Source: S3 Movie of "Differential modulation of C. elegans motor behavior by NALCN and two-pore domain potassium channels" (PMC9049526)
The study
The authors use genetics and behaviour in the nematode Caenorhabditis elegans to ask how two-pore domain potassium "leak" channels (the twk genes, especially twk-40) and the sodium leak channel NALCN affect body curvature and locomotion. They compare mutants with wild type.

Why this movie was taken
It is the wild-type (N2 strain) reference for the touch-triggered backward locomotion assay, to be compared with films of mutants. In this assay a young adult on an NGM agar plate with a thin bacterial lawn is gently touched on the head, and backward body bends (backward tail turns) are counted until it stops or resumes forward movement. It is not certain that the touch itself is visible in the film. One animal is seen in a single panel, in plain transmitted light with no fluorescent marker. The small oval objects on the plate are not identified by the paper. There are no labels, clock or scale bar; frame interval and magnification are not stated.

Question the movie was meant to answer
How does a wild-type animal move, and what body shape does it take, in the head-touch assay?

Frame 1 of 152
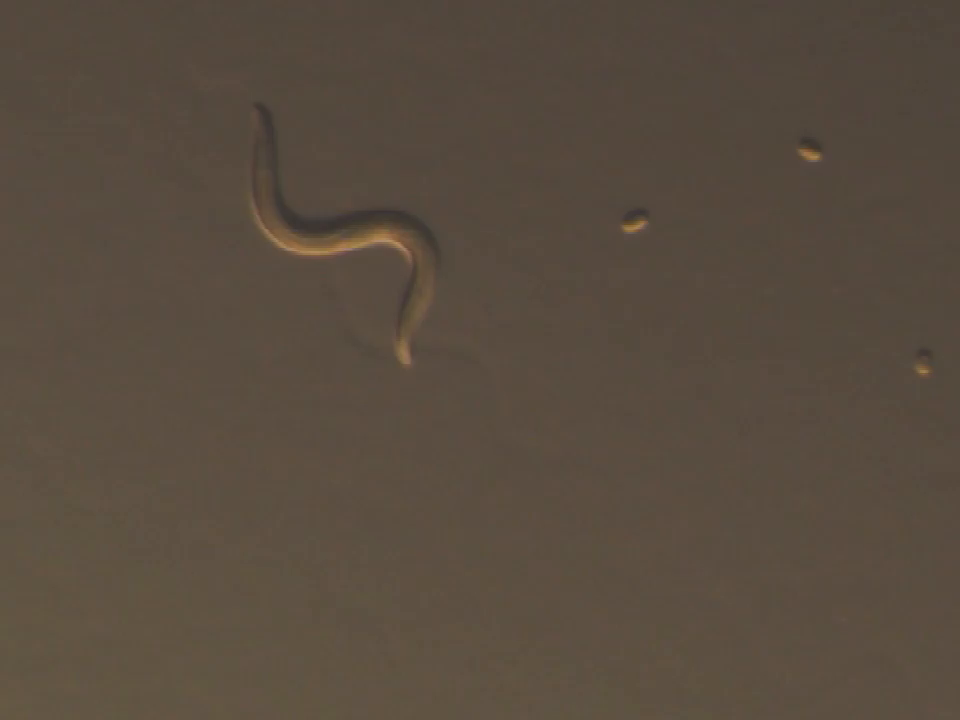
The system is one wild-type *C. elegans* adult crawling on its side, so its bends are dorsoventral. From other work, excitatory cholinergic motor neurons contract body-wall muscle on one side while GABAergic neurons relax the opposite side, and the alternation travels along the body as a wave. B-type motor neurons, driven by AVB and PVC, send the wave from head to tail for forward crawling. A-type motor neurons, driven mainly by AVA, send it from tail to head for reversal (PMC5780044). Gentle head touch excites the ALM and AVM touch neurons, which tip this balance toward backward movement. NALCN sodium leak depolarizes neurons and TWK potassium leak opposes it, so together they should set how readily these circuits fire and how deeply the body bends. This animal gives the normal baseline.

Here the worm holds a smooth S, with two well-formed bends of opposite sign, so dorsal and ventral muscles are active in alternating regions and neither side dominates. The upper end is probably the head: a paler stretch about a sixth of the body long meets denser body at a sharp boundary, as where the pharynx joins the intestine. A faint track already runs on past the tail, so this animal or another has crawled there before. No touching tool is visible, and a single posture cannot show whether the animal is advancing, reversing or pausing.

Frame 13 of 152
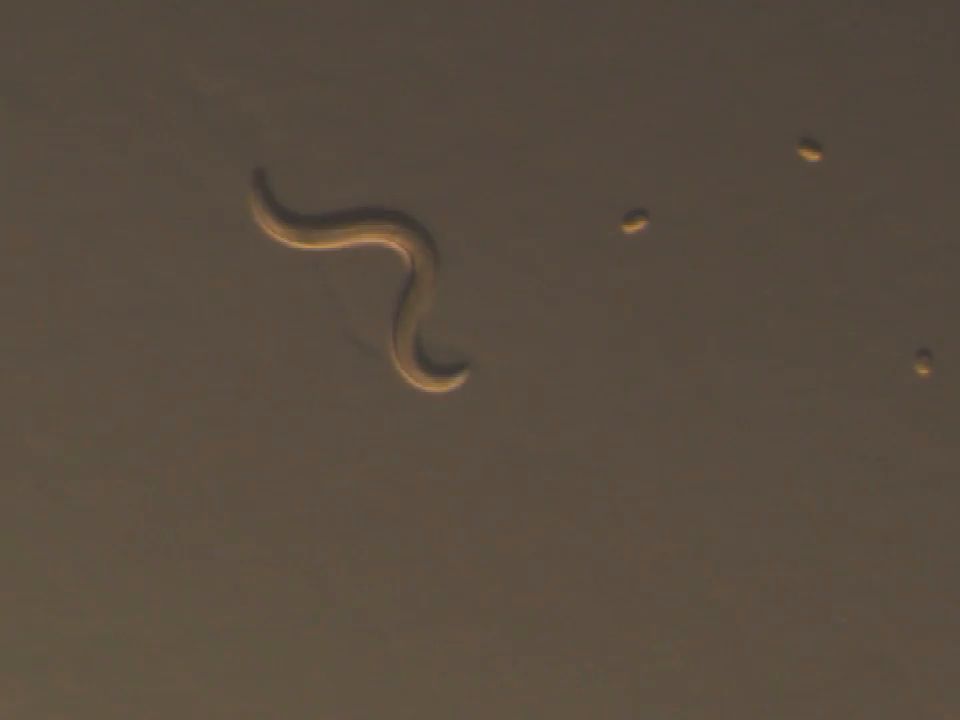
The worm is reversing tail-first as soon as it is seen to move, sliding along its own curved path by about a sixth of its length between frames 5 and 13. The first five frames are one repeated image, so they show neither a pause nor the moment the reversal began. The two original bends stay almost fixed on the agar while the head is drawn back into the first, and the tail curls into a new bend of opposite sign. Bending therefore begins at the tail and passes toward the head, so muscle contraction is being handed along the body at roughly travel speed, with little slip.

This is the pattern expected from AVA and A-type motor neurons, whose wave runs from tail to head. The call rests on the pale stretch with its sharp inner boundary at the trailing end, which fits the pharynx meeting the intestine. The direction also fits a response to head touch, but no tool is visible and the trigger is not seen.

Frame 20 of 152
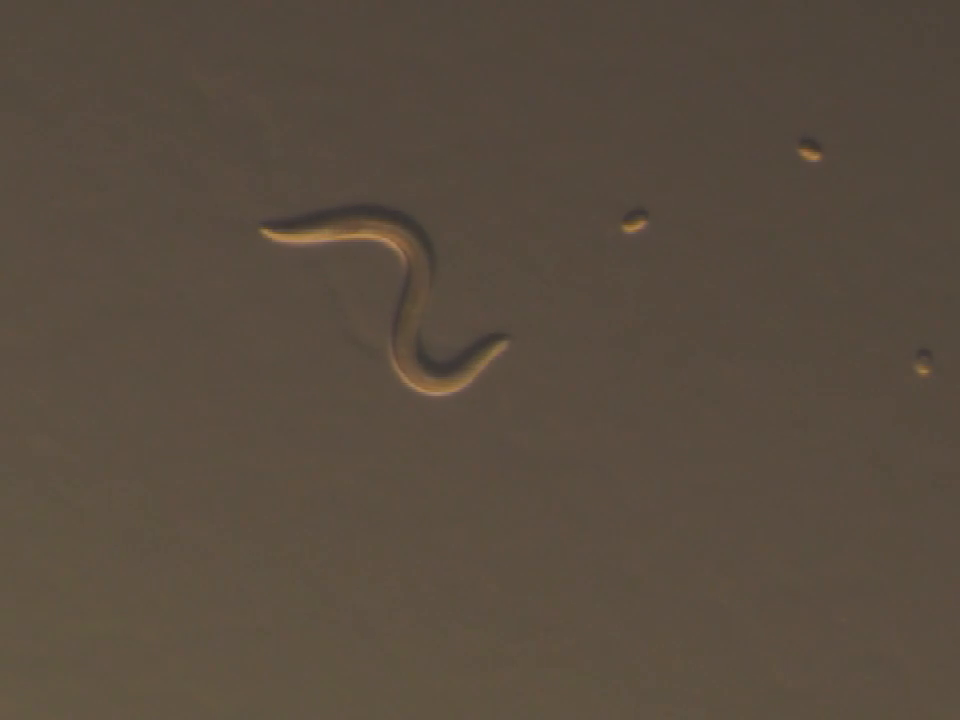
The worm keeps reversing, and one cycle of its bending wave is running off the head. The body slides about an eighth of its length along its own track while the two main bends stay nearly fixed on the agar. Each muscle segment therefore takes up the curvature of the segment nearer the tail, and contraction probably shifts from one side to the other as it does so. The upturned head loses its curve and straightens as it is drawn into the path. The tail extends out of its bend, and its tip has begun to level off, perhaps the start of the next, opposite bend.

The tail looks blunt and the head fine in this oblique light, so tip shape alone would mislead; the fine translucent tail spike is probably not resolved. The head also follows the body's track as it straightens. Reversal through AVA and A-type motor neurons remains the better reading. There is no change of direction or visible touch to mark a response.

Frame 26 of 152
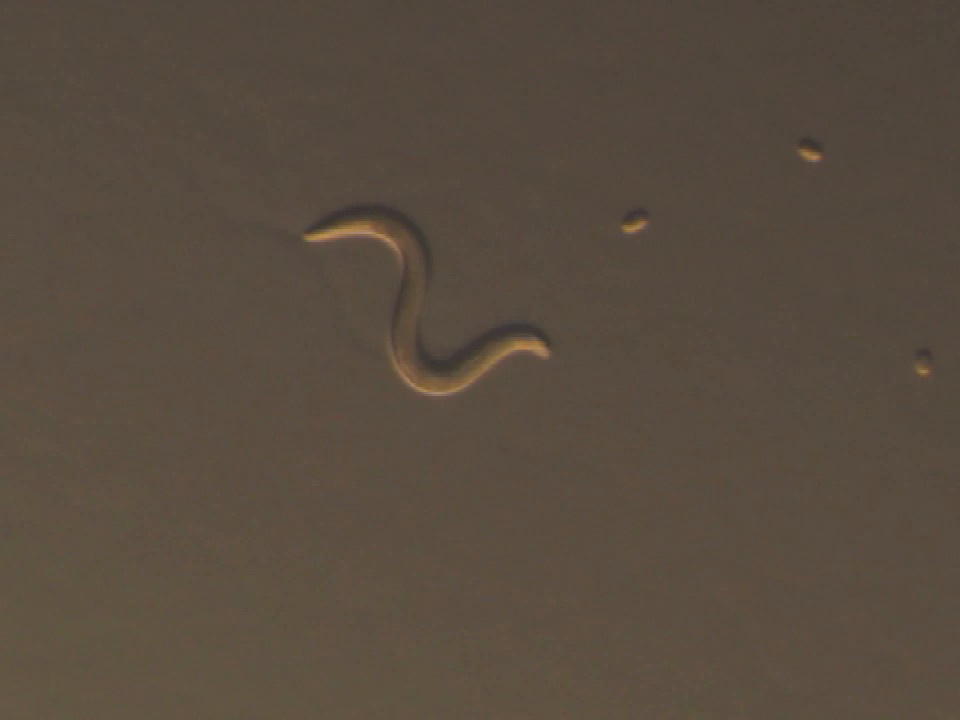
The worm has begun its next half-cycle of backward bending. Its tail tip levels off, then turns over and down, opposite in sign to the bend just behind it, confirming the start suspected in the last note. Muscles on the opposite side have therefore probably taken over at the tail, while the two older bends remain nearly fixed on the agar. The body slides roughly a tenth of its length through them at close to its earlier pace, and the head is drawn toward the upper bend.

Starting each bend at the tail fits A-type motor neurons, which in other work generate rhythm themselves and can drive backward crawling even without the premotor interneurons (PMC5780044). AVA would then set how strongly and how long they run. Neuronal activity is not seen here, so the source of the rhythm is inferred from where the bends begin.

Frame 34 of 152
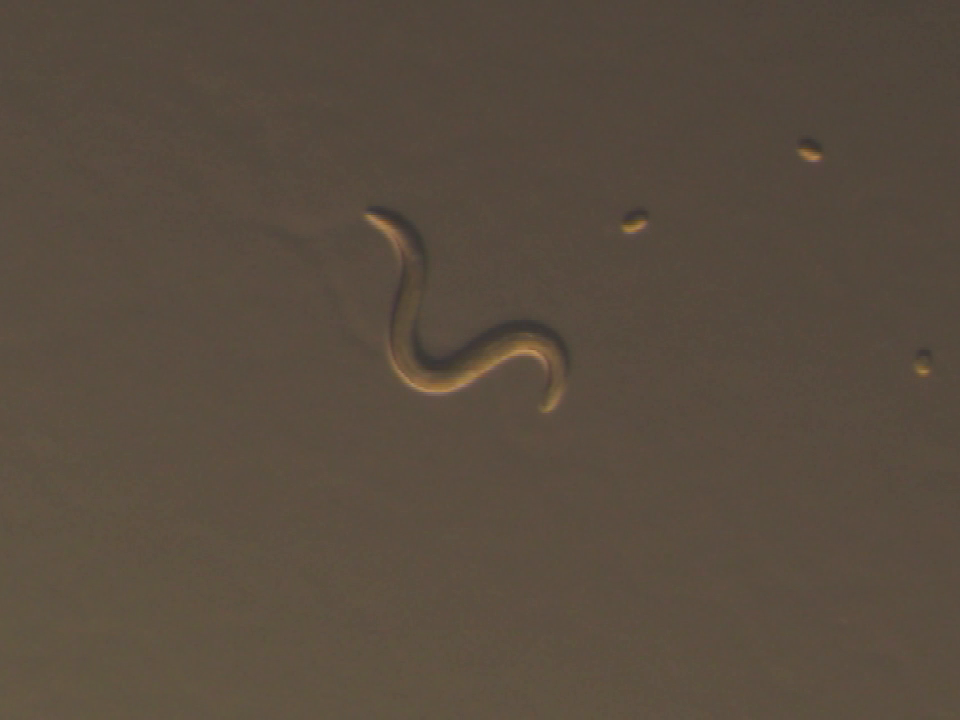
The worm is deepening the bend it has just begun, with muscles on the inner side of the tail probably shortening while those opposite relax. The tail turns down into a hook, tightest at the very tip partway through, then opens slightly as it extends. Nearer the head, the older middle bend stays nearly fixed on the agar while about a sixth of a body length slides through, at a pace close to before. The head is drawn over the upper bend, which is being lost as the body leaves it. The wave thus renews itself at the tail while the oldest half-cycle runs off at the head.

The tail now looks slender and tapered. The head still has its pale stretch ending at denser body, probably the pharynx meeting the intestine. Both fit reversal driven by AVA and A-type motor neurons, as expected in this assay.

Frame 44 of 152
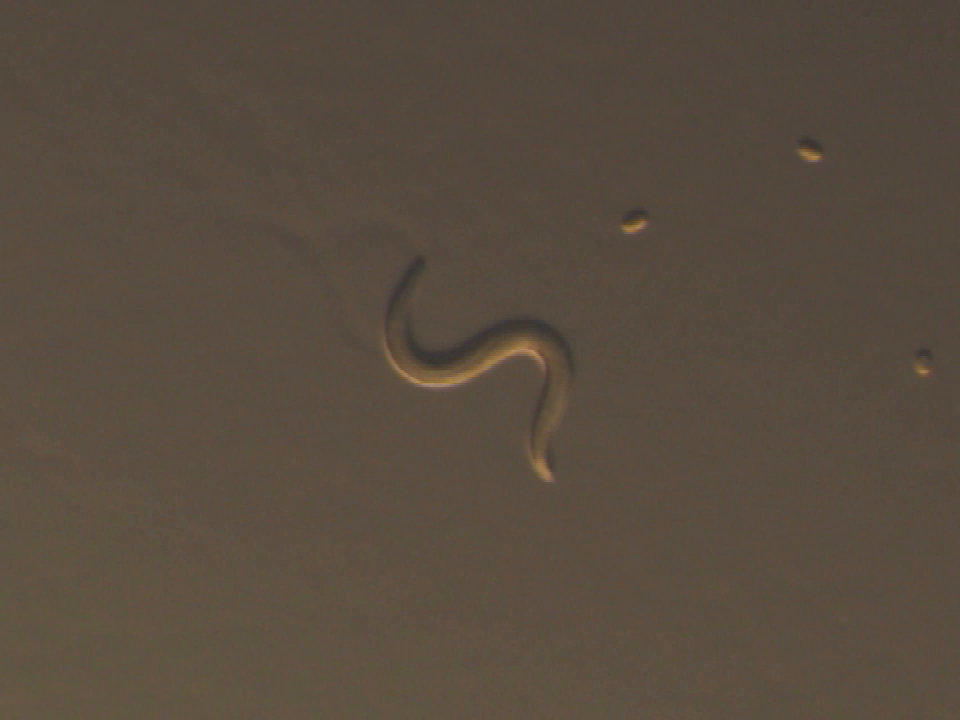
The worm has started another half-cycle, so the tail is alternating rhythmically between dorsal and ventral contraction. The hook unrolls as the tail extends, then its tip turns the opposite way late in the interval, about 18 frames after the last such switch. Muscles on the inner side of the hook have probably relaxed at the tip while the opposing muscles shorten. Farther along, the two main bends stay nearly fixed on the agar while about a sixth of a body length slides through, so the pace holds. The head loses its last bend and follows its track into the curve ahead, which fits wave propagation with little slip.

The head darkens as it turns in the oblique light, but the sharp boundary behind its pale stretch stays about a sixth of a body length from the tip, as it was in the first frames. A feature that travels with the body is anatomical, and this one is where the pharynx should meet the intestine. The worm is therefore very probably moving tail-first, through AVA and A-type motor neurons.

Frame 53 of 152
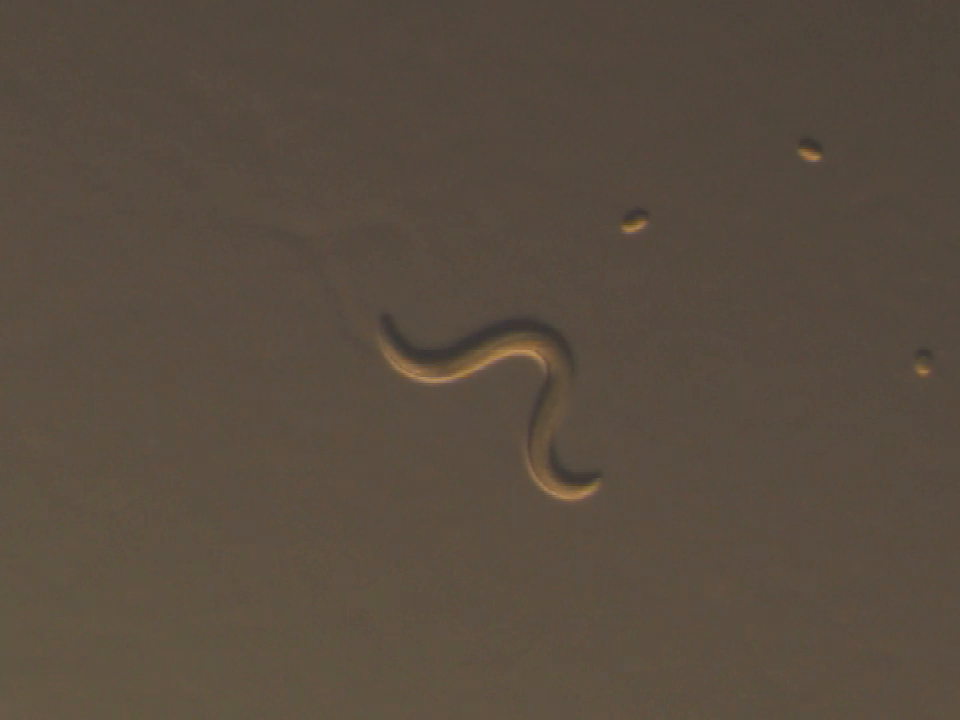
The worm deepens the half-cycle it had just begun. The tail turns across and then back up, so a small tilt at the tip becomes a deep, rounded bend, probably as muscle shortens along a growing stretch on its inner side while the opposite side relaxes. The body now carries three bends of alternating sign, and the new one approaches the middle bend in depth, so neither the dorsal nor the ventral side clearly dominates. That balance is a useful wild-type baseline for judging altered body curvature.

The two older bends stay nearly fixed on the agar while about a sixth of a body length slides through. The head is drawn back along its track into the first bend, so its own curvature shortens and opens. Backward propulsion continues at a similar pace, with little slip and no change of direction.

The pointed tail tip and blunter head agree with tail-first reversal through AVA and A-type motor neurons.

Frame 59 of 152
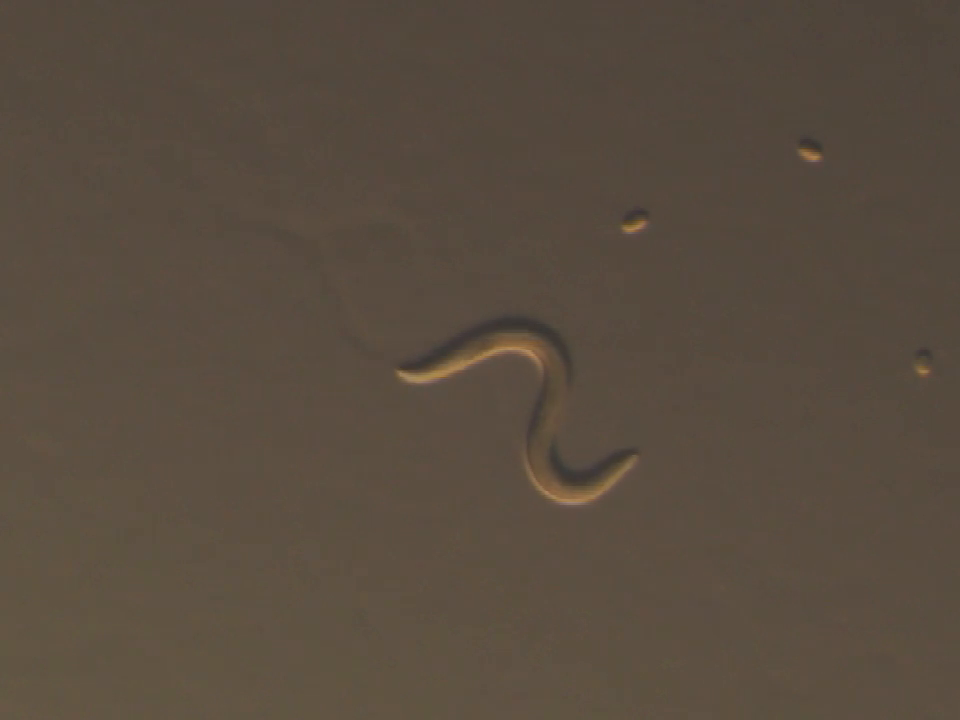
The worm is finishing a half-cycle at its tail. The inner-side contraction that built the newest bend now lies nearer the head than the tip, and the tip extends from a curl into a nearly straight segment. Muscle on the two sides is probably close to balanced there, as expected just before another switch. The last switch came about 17 frames ago and the one before it about 18 frames earlier, so one is due, though no opposite bend has formed yet.

The body slides a little over a tenth of its length through the two older bends, which stay nearly fixed on the agar, so the pace holds. The head loses its upturned bend almost completely as that half-cycle runs off the body.

The faint groove beside the path was already there in the first frame, running on past the tail, so this pass did not make it. It may be the animal's own earlier forward track, but the worm is not exactly retracing it, and another animal could have left it. It says little about direction; the pharynx position still points to reversal.

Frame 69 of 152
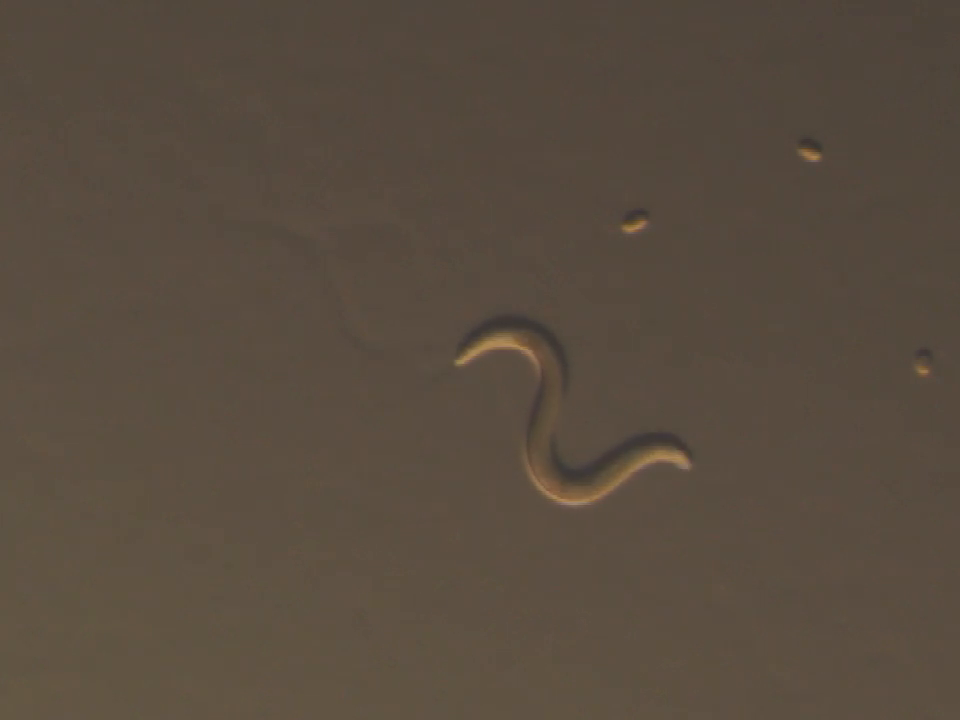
The worm makes the switch that was due, and its tail starts another half-cycle. The tail tip first extends and levels off, then turns downward about 21 frames after the last reversal of bend and deepens into a short hook. Muscle on the newly concave side is probably shortening there while the opposing muscle relaxes. Successive switches about 18 and 21 frames apart suggest a fairly steady rhythm, with a full cycle of roughly 40 frames.

The two established bends stay nearly fixed on the agar as about a sixth of a body length slides through, so backward thrust and pace hold. The head loses the last of its upturned curve and follows its track into the upper bend.

The tail tip looks blunt and the head finely pointed here, but in this oblique light tip shape is a poor guide to the ends. The wave still starts at the end away from the pharynx, as A-type motor neurons driven by AVA would produce.

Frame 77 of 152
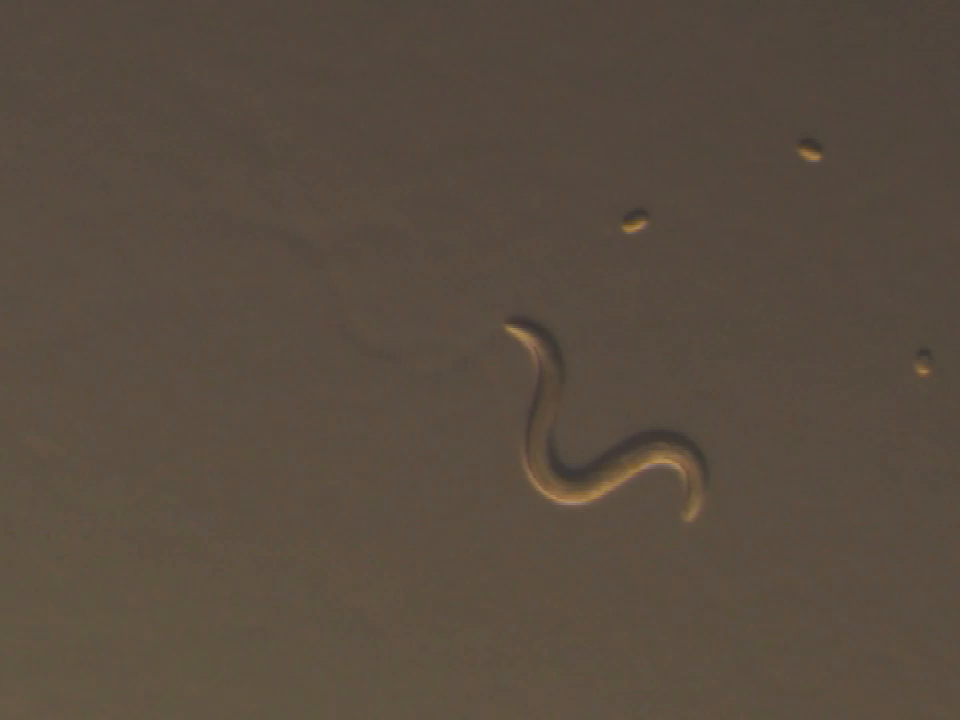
The worm is building the half-cycle that began at the last switch. Inner-side muscle is probably shortening along a growing stretch of the tail, since the short hook becomes a rounded bend that turns the tail steeply downward. The very tip curls inward late in the interval, then reopens as it extends. A similar hook formed about 43 frames ago, which supports a full cycle of roughly 40 frames.

The middle bend stays nearly fixed on the agar while about a sixth of a body length slides through it. The head is drawn back over the upper bend, so most of that half-cycle has run off the body. New curvature at the tail still replaces old curvature at the head, keeping thrust steady with little slip.

The brief curl at the tip belongs to the tail and repeats once per cycle, so it is probably the steepest moment of each tail bend, not an exploratory flexion. The worm shows no change of direction, and AVA-driven reversal continues.

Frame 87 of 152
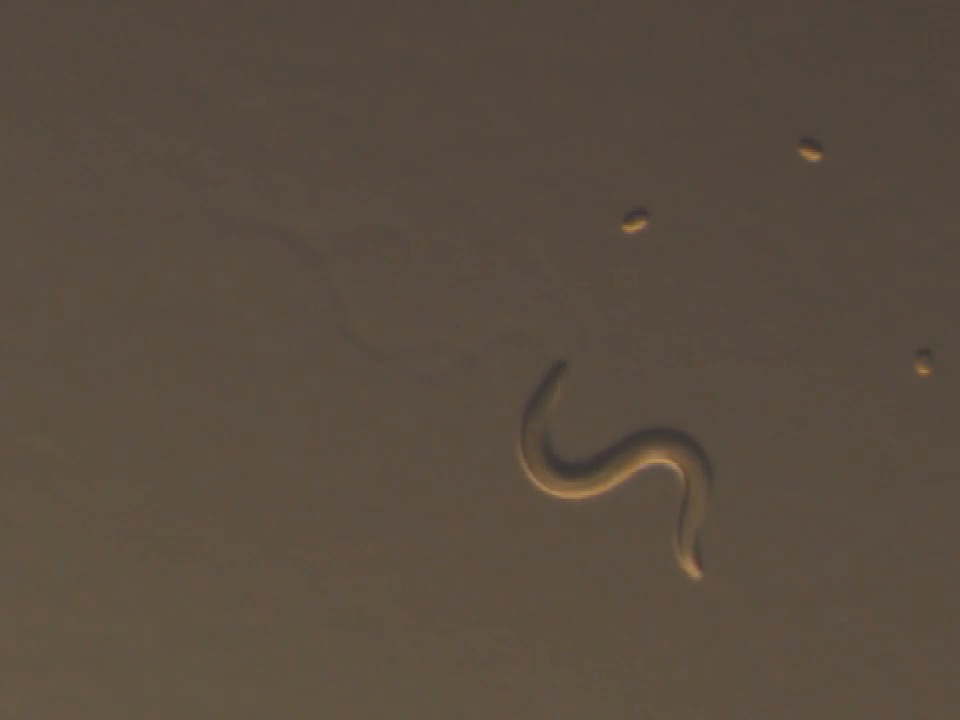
The worm starts another half-cycle: the muscle balance at its tail has probably passed through neutral and then shifted to the opposite side. The tail first extends out of its inward curl into an almost straight segment, then its tip turns outward late in the interval. This comes about 21 frames after the last switch, matching the previous spacing and strengthening the estimate of a 40-frame cycle.

The two main bends stay nearly fixed on the agar while roughly a sixth of a body length slides through. The head first straightens and then takes on the curve of the middle bend, so the oldest half-cycle has now run off completely. Backward thrust therefore continues with little slip, and two deep, opposite bends are maintained.

The head now looks rounded, and the boundary behind its pale stretch again lies about a sixth of a body length from the tip, as when it last turned this way. This repeat of the pharynx-intestine landmark strengthens the case for AVA-driven reversal.

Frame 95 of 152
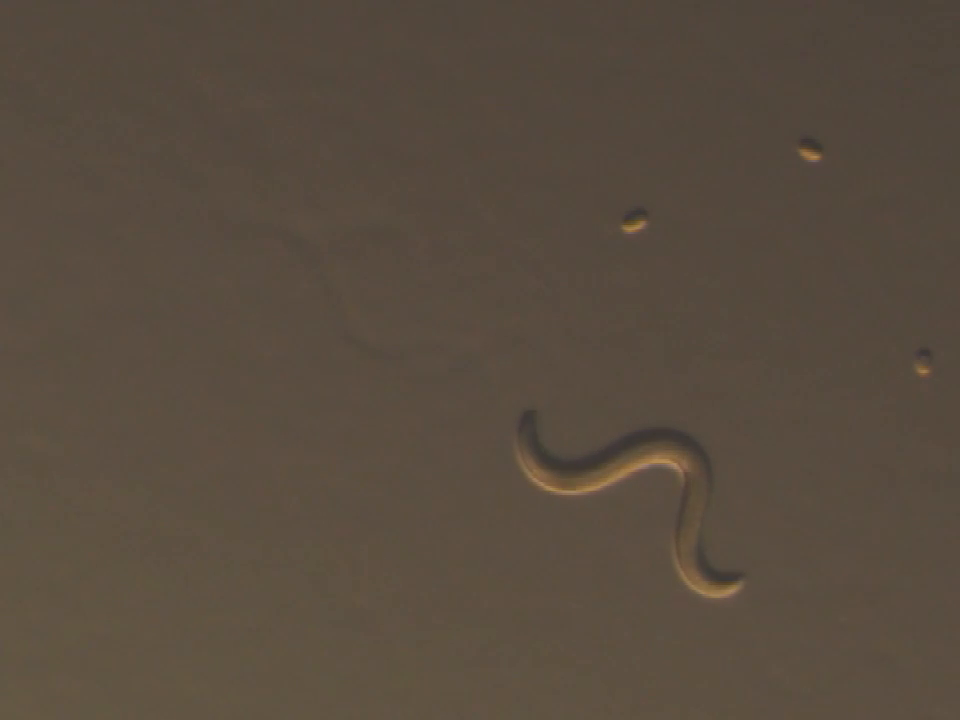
The worm is turning the tilt it had just begun into a full bend. Muscle along the inner side of the tail is probably shortening over a growing stretch while the opposite side relaxes, because the outward-turned tip curves steadily through level and then upward. A bend of the same sign formed about 43 frames ago, so the same side is active again after one roughly 40-frame cycle.

The two older bends stay nearly fixed on the agar while about a seventh of a body length slides through, and the head is drawn down into the middle bend. Three alternating bends are again present, so the wild-type waveform is repeating without drift toward one side.

The tail sweeps smoothly and the head follows close to the body's track, without obvious rapid nose flexions. In other work, touch-evoked reversal suppresses those exploratory head movements (PMC3614513), and the same may be happening here, though small flexions could escape this resolution.

